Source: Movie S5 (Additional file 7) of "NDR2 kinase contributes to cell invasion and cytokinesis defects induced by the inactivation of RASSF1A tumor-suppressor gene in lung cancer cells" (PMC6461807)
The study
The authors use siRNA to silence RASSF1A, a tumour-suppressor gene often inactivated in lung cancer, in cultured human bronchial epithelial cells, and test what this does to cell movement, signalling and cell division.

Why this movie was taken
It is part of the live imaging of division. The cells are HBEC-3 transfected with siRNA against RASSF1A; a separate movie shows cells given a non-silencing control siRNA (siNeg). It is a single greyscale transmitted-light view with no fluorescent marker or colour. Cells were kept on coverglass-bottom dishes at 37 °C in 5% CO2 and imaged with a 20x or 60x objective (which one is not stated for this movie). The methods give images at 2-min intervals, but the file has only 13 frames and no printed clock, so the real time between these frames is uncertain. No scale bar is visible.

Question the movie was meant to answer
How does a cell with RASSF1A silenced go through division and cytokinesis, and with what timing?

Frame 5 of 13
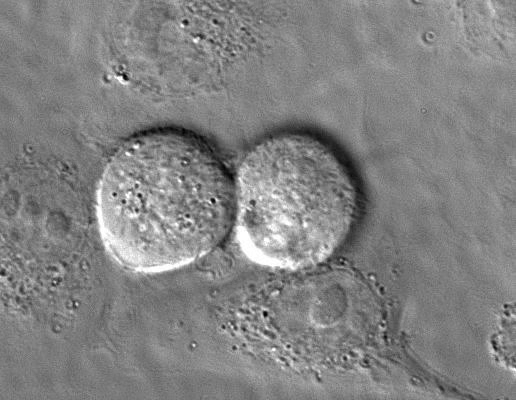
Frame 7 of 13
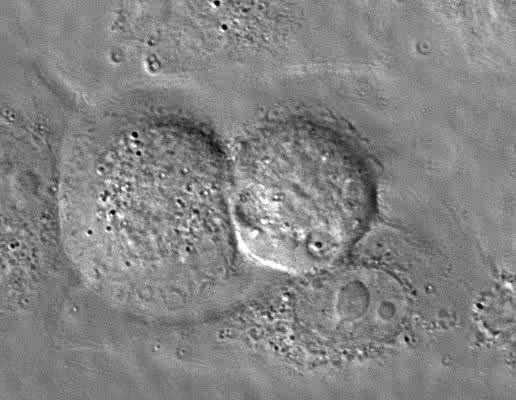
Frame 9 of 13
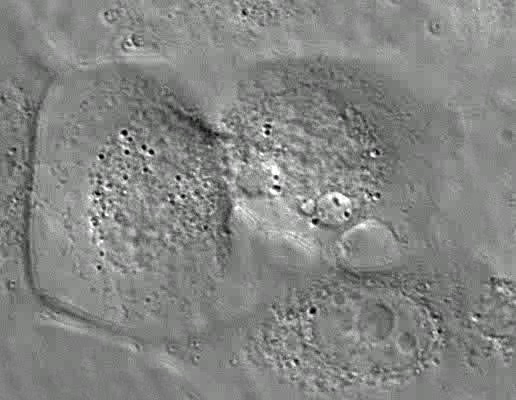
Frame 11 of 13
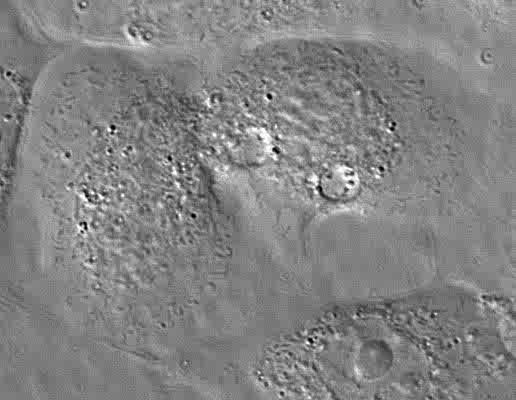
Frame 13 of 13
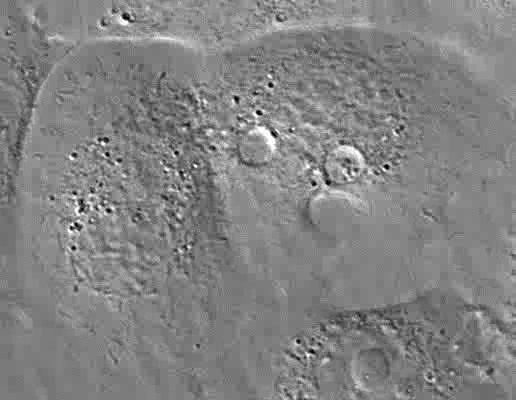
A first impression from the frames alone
The sister boundary disappears progressively after two rounded daughters have formed. Seen: a line runs between the daughters in frame 8. It weakens in the middle by frame 9, and by frame 13 granular cytoplasm abuts over almost half the original cell diameter with no clear edge. The upper cleft shrinks to a shallow dip while the lower cleft stays sharp. Established: an unsevered bridge can reopen late and give a binucleate cell. Inference: late furrow regression after RASSF1A silencing is possible, but two thin overlapping cells would look similar. Nearby vacuoles and granules stay sharp, so overall blur is a poor explanation.

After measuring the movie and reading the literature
Sister-cell boundary fades as dividing cells flatten
In one RASSF1A-silenced airway cell, the line between its two daughters fades until about half of it cannot be seen in the last frame, but real outer cell edges also fade from view and one control pair shows only part of its boundary, so the movie cannot show that the daughters merged.

First, what is missing: no membrane marker, dye exchange or later follow-up exists, so whether the two daughters share cytoplasm is untested. The claim covers one division in one movie.

A dividing cell rounds up, pinches in two, and the daughters flatten again. Does the line between these RASSF1A-silenced daughters fade because they reopened, or because flat, touching cells give little contrast?

The fading is real but later and smaller than reported. A brightness step is detectable at nine of nine positions through frame 11, eight in frame 12 and five in frame 13, where the upper half is lost. The thin dark line is weak in the middle from frame 8. The lower part also loses more than half its contrast.

One test went against my explanation. If flattening alone were at work, free outer edges and the contact should fade together. Instead the outer edges reach background level by frames 9-10, before the contact does. Nor does even flattening explain loss from one end.

Three results still show that an unseen boundary is weak evidence here. Outer edges that must still have a membrane go from 18 of 18 positions detectable to 0 of 18. In the single control pair, only 4 of 9 positions along the contact are detectable, in one late image; earlier control frames are spoiled by drawn marks. In another silenced pair, the line sinks to the detection limit in frames 62-65, narrowly, then returns in all eight frames 68-75. That pair then loses its line, at or below the limit in 17 of its last 18 frames, which fits either fading or true failure.

The paper uses this movie for slow abscission, about 40 against 24 minutes. It counts 45 failures among 76 silenced cells, 17 without abscission, and shows more binucleate and interconnected cells. Its division staining, Fig 5B, has no boundary measurement. If these daughters did rejoin, the event would lie near that reported class. Furrow regression to binucleate cells is known for v-Src.

I put fading from flattening and overlap at about 60%, late regression at 22%, a never-sealed bridge at 13% and compression alone at 5%. The seen part is contrast loss; its cause is inferred. The apparent merging is best treated as an optical effect, and interest is low.

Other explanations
(1) Late furrow regression after full ingression: about 22%. For: the loss starts at one end; rims and contact do not fade in step; silenced cells often fail to divide or become binucleate (Fig 6B, S10J, S12A); in file 10 the line is finally at or below the limit in 17 of 18 frames, 79-96. Against: a contact step remains at 9 of 9 positions to frame 11 and 5 of 9 in the last; real rims vanish too; control partly invisible; file ends at once. (2) Furrow never sealed and a broad bridge widens: about 13%. Same for and against; frames 4-5 look separated in focus, but a bridge out of focus is possible. (3) Compression alone: about 5%. Blockiness rises to 1.97 at frame 12; interior texture persists, which argues against. Granules do not decide: left 46-63 throughout; right 19 to 44 by frame 8 then 41-46, so no increase while the line fades; this is weakly against large mixing.

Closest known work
Nearest: PMC6461807 (source, opened): same cells and silencing; reports unfinished abscission, broad bridges, binucleation. Left unreported: the fading in this one movie, whose cause is untested. PMC5412395 (opened): review; v-Src time-lapse shows furrow regression and binucleate cells; same proposed outcome, different trigger. PMC5192180 (opened): abscission failure and binucleate outcome on Aurora B S227A by time-lapse; different trigger, with markers. PMC7390632 (opened): searched words found no regression result. PMC4910772 (not opened, abstract only): live imaging of binucleation after nanotubes. Checks found no other paper on RASSF1A and cytokinesis in the open collection.

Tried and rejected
Single-point line test: noisy, replaced by nine positions. Parallel fading of rim and contact: failed in frames 8-13, because the rim hits its floor first. The rim search is bounded and may miss far edges late on. Control frames 7 and 9 discarded: drawn arrows and ellipses inflate their placebo limits (51 and 48); frames 11 and 12 are one image (difference 0.01), so the control gives one usable late time. File 10 frames 66-67 discarded from the every-frame test: placebo limits 66 and 31 because interpolated positions hit cell edges. Global blur rejected. No repeated frames in the main movie (differences 13-18). Frame interval unknown, so no timing.

